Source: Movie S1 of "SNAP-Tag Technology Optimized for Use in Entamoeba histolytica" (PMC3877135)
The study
The authors redesign the gene for the SNAP protein tag to suit the codon usage of the parasite Entamoeba histolytica, and test it as a labelling tool. The tag is not fluorescent itself; it binds covalently to added dye-carrying substrates.

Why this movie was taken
It is the live-cell test of the tag. Trophozoites (strain HM-1:IMSS) carry a tetracycline-inducible SNAP protein with a KDEL endoplasmic reticulum retention signal. They were induced for 24 h, incubated with the dye SNAP-Cell TMR-Star (red) for 6 h, and left to adhere to a dish for 30 min. Imaging was at 37°C with a 60× oil objective, with deconvolution. Methods give the imaging medium as PBS with 1% low-melting agarose; Results mention growth medium. Single panel, one red channel; red reports dye-labelled SNAP protein. Playback is 3× normal speed; the frame interval is not stated, and no clock or scale bar is visible in the frames supplied. Whether frames are single planes or projections is not stated.

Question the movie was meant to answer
Can the tagged protein be followed in a living trophozoite, and if so, where is the signal and what do it and the cell do over time?

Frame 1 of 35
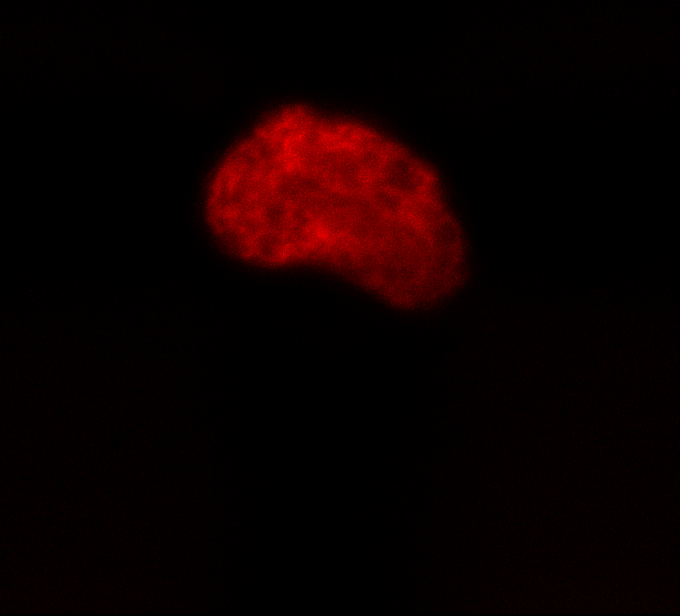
The cell is a single *Entamoeba histolytica* trophozoite, the motile, feeding stage of the parasite, which has been induced to make SNAP protein carrying a KDEL signal. In other work, trophozoites crawl by actomyosin contraction that drives cytoplasm into pseudopods and blebs, and they carry many vacuoles for endocytosis and digestion. Their ER lacks the neatly stacked look of many eukaryotes, but photobleaching work supports a continuous compartment. KDEL receptors normally return escaped proteins from Golgi-like compartments to the ER. TMR-Star crosses the membrane and bonds covalently to SNAP, so the movie tests whether the labelled protein can be followed while the cell lives and moves.

At the start, the trophozoite is asymmetric and bean-shaped, with one concave flank and a small bump on the opposite side, so it is polarised or changing shape, though one frame cannot show which end leads. Labelled SNAP fills most of the cell as an uneven mesh around rounded dark gaps, probably vacuoles that exclude it, and possibly nuclei. This fits a widespread ER, but without an ER co-marker, cytosolic protein or unbound dye could contribute. One lobe is dimmer and smoother; it may be thinner, or hold less ER, as a pseudopod might.

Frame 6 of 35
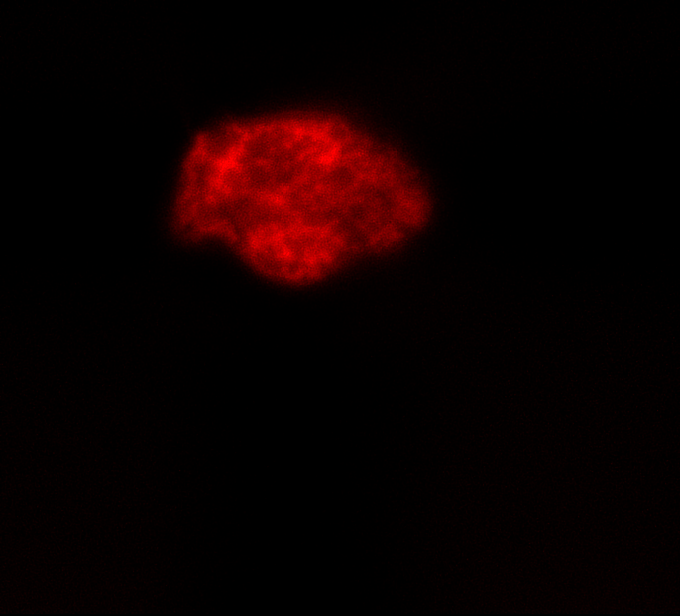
The trophozoite is already crawling, away from its dim lobe: it first pulls that lobe in, then pushes out at the opposite end. The lobe shortens until its concave flank is nearly gone; a corner then sharpens at the far end and broadens into a new lobe, while the flank itself bulges, leaving a notch between the two. Both ends shift the same way, and the whole cell moves about 15% of its length over these frames. The dim lobe was therefore withdrawing as a rear, not advancing as a pseudopod; whether it had led before the movie began cannot be known. Retraction before protrusion would fit actomyosin squeezing cytoplasm from one end to the other, though neither actin nor pressure is visible here.

Labelled SNAP already fills the new lobe, with bright strands, so its compartment probably flows in with the cytoplasm rather than lagging behind. The mesh rearranges and looks coarser, with bright patches in the new lobe and the flank bulge. ER crowding could explain this, but so could a change in thickness or focus.

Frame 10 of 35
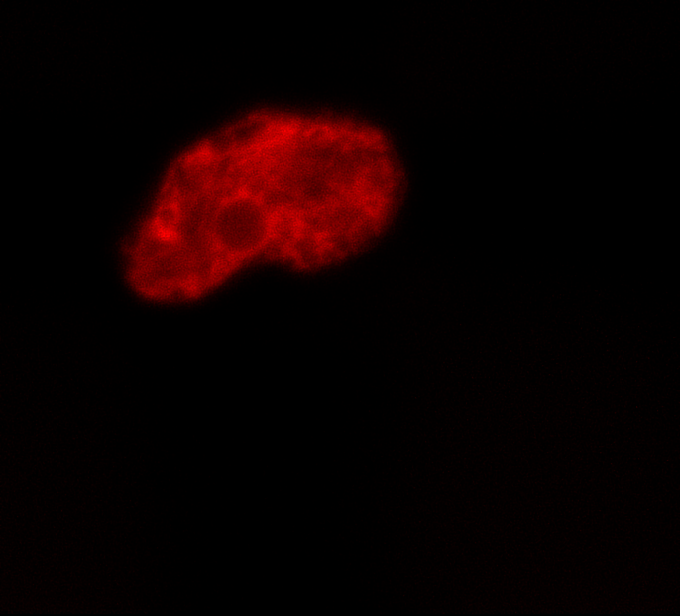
The trophozoite now commits to the new lobe and keeps crawling in the same general direction. A small, dim protrusion rises at the lobe's outer corner and is withdrawn. The lobe then rounds and finally surges forward, bending toward the notched flank, with its biggest advance at the end. Meanwhile the opposite end draws in and becomes blunt, so the whole cell shifts. Rear contraction driving cytoplasm into one winning pseudopod would fit, though adhesion and actomyosin are not visible.

Labelled SNAP fills the lobe as it advances, supporting the idea that its compartment is carried with the flow. A dim spot in mid-cell appears to move toward the lobe's base and sharpens into a smooth, round body bordered by signal, almost a fifth of the cell's length across to the middle of its rim. A nucleus is the likelier reading, because a KDEL-tagged GFP marks a perinuclear compartment in living trophozoites (PMC3286455); a large vacuole surrounded by ER remains possible, as there is no DNA marker. Its apparent enlargement probably reflects movement into focus. A smaller ringed gap beside bright signal in the lobe is probably a vesicle.

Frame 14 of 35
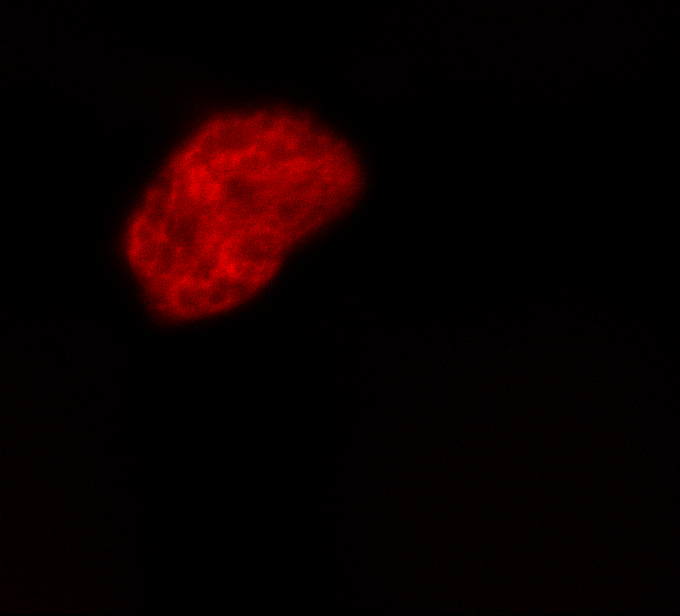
The trophozoite keeps moving toward its new lobe, but now mainly by gathering in its rear. The rear withdraws with increasing speed while the front creeps forward, so the cell becomes shorter and more compact. A pointed outer corner of the lobe briefly pushes out and is pulled back, and the lobe broadens and advances toward the notched side instead. The flank bulge is absorbed, leaving only a shallow notch. Rear contraction feeding a front that keeps adjusting its direction would fit; the smaller outline probably means the cell is also thickening.

The round body travels farther into the lobe with a clear rim of labelled SNAP, then disappears abruptly. Displacement by flowing cytoplasm out of the focal plane is more likely than its loss, so it remains either nucleus or vacuole. Labelled SNAP persists throughout, and at the front it now outlines several smaller rounded gaps, probably vesicles carried in or brought into focus with the surrounding ER.

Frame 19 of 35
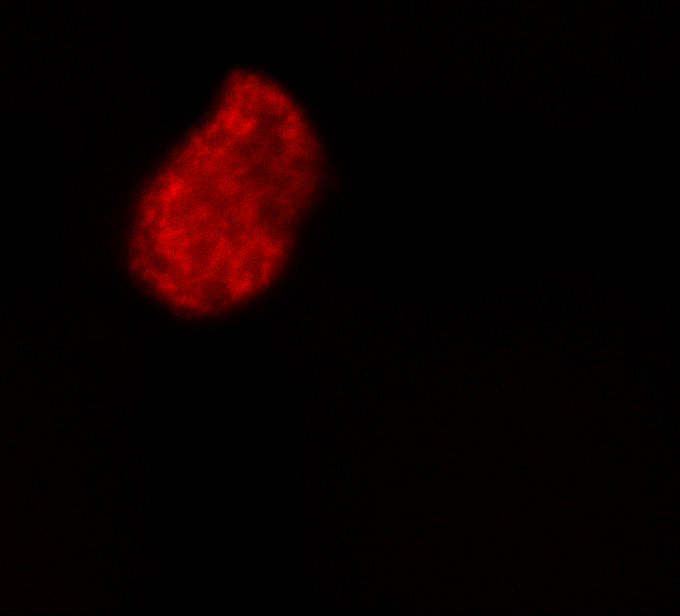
The trophozoite changes direction again, opening a new protrusion on the outer shoulder of the end it had been withdrawing. It begins as a faint, narrow haze without a sharp edge, lengthens, then gains a crisp outline and broadens at its base into a stout lobe; its tip makes no further gain once crisp, and by the end has rounded and slipped slightly back. The adjacent old rear tip keeps retracting, while the former front rounds off its pointed corner but stays nearly in place. The cell therefore turns its long axis and hardly travels, making the smallest displacement of any stage so far. Cytoplasm driven through a local weak point in the cortex, as in blebbing, could explain this, though an actin-driven pseudopod is also possible.

Labelled SNAP is at about a third of body brightness in the hazy protrusion and approaches body brightness as the lobe widens. The blurred start suggests that the protrusion first lay out of the focal plane and then came into it, so this is weak evidence that ER lags behind the leading edge. One frame is more telling: the outline is already crisp while the signal is still dim, which fits either a thin lobe or ER arriving slightly late. The mesh becomes more granular, probably through flow or a shift in focal plane. The round body does not clearly reappear.

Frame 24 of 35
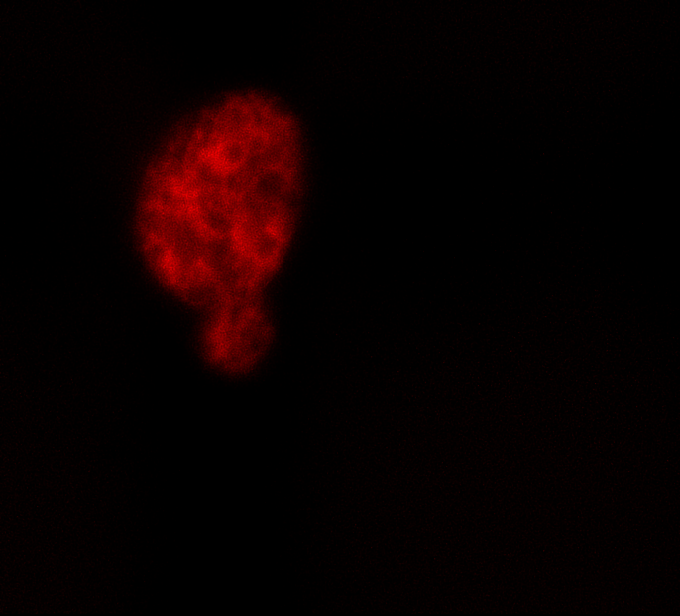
The trophozoite abandons its previous extension and pushes a rounded lobe out of the opposite, broader end. The tapered end first draws in and the body becomes oval. A faint, ragged projection on the neighbouring flank grows briefly, then fades without filling, perhaps a failed protrusion or a membrane tether. Next, a dim haze appears at the broad end, and by the following frame a bulbous lobe stands there on a narrow neck. The narrow neck and round head favour blebbing: pressure from contraction probably forces cytoplasm through a local gap in the actin cortex. The haze has no sharp edge, so the lobe may have started out of focus and be less abrupt than it looks; a fast actin-driven pseudopod is not excluded. In other work, crawling of these amoebae on uncoated glass uses both blebs and pseudopods, with pressure gradients helping to fill them (PMC11302856).

Labelled SNAP is already throughout the lobe, at about 70% of body brightness, with a brighter side and a small dark gap. Its compartment therefore enters early, though how far it trails the membrane cannot be timed from a blurred start. Cytosolic label would enter similarly. In the body, the mesh coarsens around clearer rounded gaps, including one with a bright rim, probably vacuoles carried into focus by the flow.

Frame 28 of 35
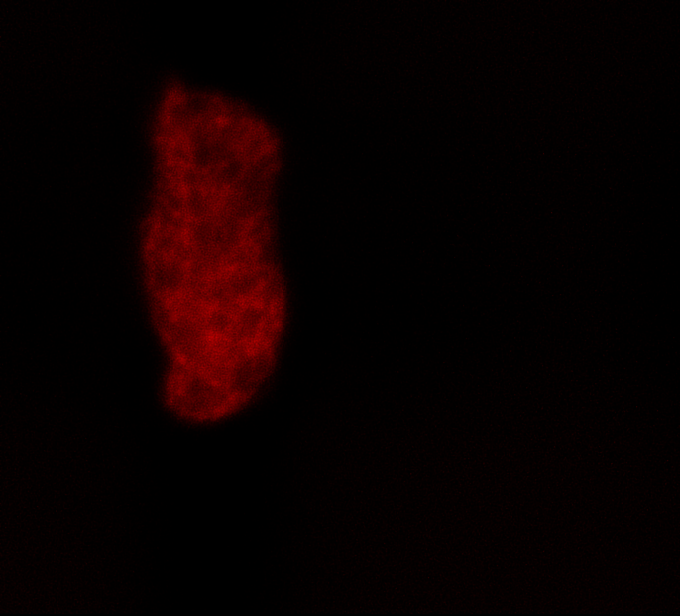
The trophozoite turns the bulb into a lasting front and streams into it, becoming a long column. The narrow neck opens first, within one frame, while the tip hardly advances. The lobe then fills, and a second, smaller bulge at its side carries the front forward in a jump before broadening and pausing. A bleb that becomes a pseudopod, then renews itself by another bleb, would fit. The rear stays put as the body narrows, so the cell is mainly elongating. A late point at one rear corner could be a new protrusion or membrane stretched from an adhesion.

Labelled SNAP fills the widened neck at once; dim gaps behind the leading edge give way to bright patches a frame later, consistent with ER arriving with the cytoplasm or just behind it. The signal then dims, most at the rear, and the mesh becomes finer. Because much of this accompanies the jump in elongation, thinning or a focus shift is more likely than protein loss, though photobleaching may contribute.

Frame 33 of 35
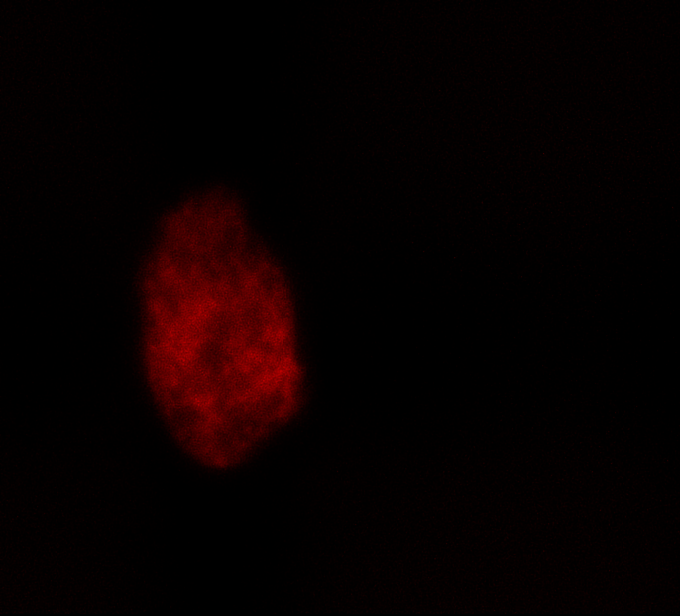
The trophozoite now completes the crawling step by bringing up its rear. The front first pauses, then jumps forward and tapers within one frame, gains a little more and stalls. From that jump onward the rear withdraws in every frame, narrowing into a dim, tail-like stump that is almost absorbed, so the column shortens into a compact oval. This order suggests rear contraction squeezing cytoplasm forward, and the stump resembles the uroid known at the back of crawling amoebae, though myosin and adhesions are unseen. The rear point lengthens slightly, then withdraws with the stump, which favours a trailing attachment over a new protrusion. At the end, a shoulder juts from the flank near the stalled front, perhaps the start of another turn.

Labelled SNAP stays throughout the cell but becomes brightest in the middle and along that flank, while the stump fades. Its compartment probably crowds forward as the body thickens; the final blurring of the mesh suggests a focus shift also contributes. A dark central gap is probably a vacuole or nucleus.

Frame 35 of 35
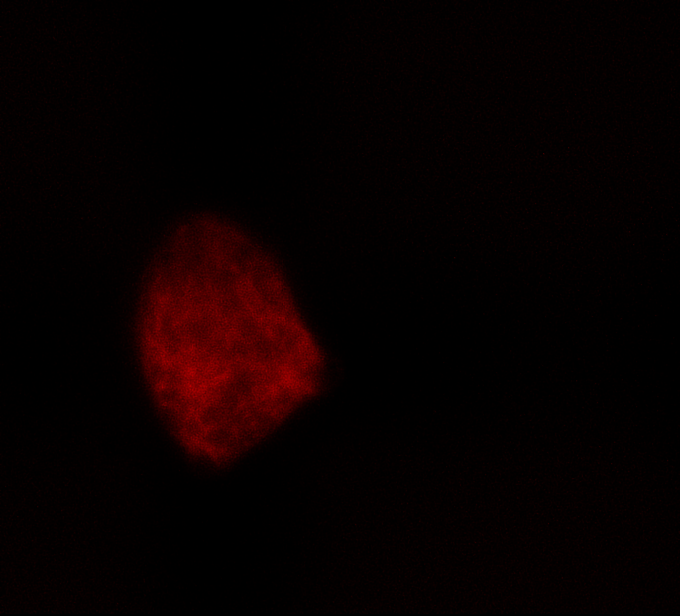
The trophozoite begins another turn, pushing the shoulder out sideways while its old front stays stalled. The rear stump is absorbed into a smooth, rounded end that keeps withdrawing, and the shoulder sharpens into a blunt, angular lobe, advancing in both frames. Rear contraction probably redirects cytoplasm toward this flank. The gradual, broad-based growth looks less like the earlier necked bulb and more like a pseudopod, though blebbing is not excluded.

Labelled SNAP fills the lobe and stays bright at its base, while the rear dims, so its compartment again moves with the cytoplasm. A very faint haze just beyond the tip may be thin membrane or cytoplasm ahead of the labelled ER, or out-of-focus signal. Dark gaps near the old front are probably vacuoles.

Overall, the tag remains trackable in a cell that repeatedly changes its leading end. The mesh fits a mobile, widespread ER, but this channel alone cannot prove ER identity or continuity.

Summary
The *Entamoeba* trophozoite crawls by repeatedly choosing, filling and abandoning fronts, probably through actomyosin contraction that drives cytoplasm toward weak or actively protruding cortex. Times are frame numbers, because the interval is unknown. It is already moving at the start, withdrawing one lobe and extending the opposite end (1–6), then surges into that new lobe (7–10) and gathers in its rear (11–14). It turns almost on the spot by opening a protrusion on its former rear (15–19), then abandons it for a necked bulb at the other end (20–24). The bulb widens into a column (25–28), the rear follows in the largest displacement of the movie (29–33), and a flank lobe starts another turn (33–35). The cell's centre travels roughly one cell length along a bent path, but ends only about two thirds of that distance from its start.

Labelled SNAP stays throughout the cell as a changing mesh around dark gaps, probably vacuoles or nuclei. It enters each lasting lobe with the cytoplasm or just behind it. The total signal in view falls by nearly half from about frame 11 to the end. Spreading of the cell explains most of the dimming per area in 24–28, but not the whole loss: the compact cell at the end is about 30% dimmer than it was at the same outlined area near frame 20. Photobleaching, or cell volume leaving the focal plane, is therefore likely, and the movie cannot separate these from loss of protein or dye.

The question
The movie answers the question partly. It clearly shows that the tagged protein can be followed in a living trophozoite: signal remains detectable through all 35 frames while the cell changes direction and crawls (compare 1, 10, 19, 28 and 35), although it weakens steadily. Location is less certain. A mesh with excluded round gaps (1, 19) and a rim around a round body (10, 11) fit a widespread ER that moves with the cytoplasm, and resemble the perinuclear, seemingly continuous compartment seen with a KDEL-tagged GFP in living trophozoites (PMC3286455). However, there is no ER co-marker, untagged dye control or photobleaching recovery test here, so ER identity, continuity and the contribution of free dye remain open. Mesh changes also cannot be separated from focus shifts.

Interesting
First, the trophozoite seems to use two protrusion styles: a necked bulb (about 24) and a gradual, broad lobe (33–35). This could mean it uses both blebs and actin-driven pseudopods, as reported for these amoebae on uncoated glass (PMC11302856). Confidence is moderate for the shapes, low for the mechanisms, because the bulb's start was out of focus and a faint haze tips the broad lobe. Faster imaging with membrane and F-actin markers, plus myosin or actin inhibitors, would test it.

Second, labelled SNAP is faint in a young protrusion (15–17) before filling it (18–19). Blur in 15 and 16 points mainly to an out-of-focus start, but in 17 the outline is crisp and the signal still dim, so ER may enter after membrane and cytosol. Confidence is low, since a thin protrusion also looks dim. Co-imaging ER, cytosolic and membrane markers in three dimensions would decide.

Third, a smooth, rimmed body travels toward the advancing lobe (clear in 10–11, perhaps traceable as a dim spot from 7), then is gone from view at 12. A nucleus carried by flow and outlined by perinuclear ER is the likelier reading, a large vacuole the alternative. Confidence is moderate for movement, low to moderate for identity. A live DNA dye, an endocytic tracer and z-stacks would distinguish them.

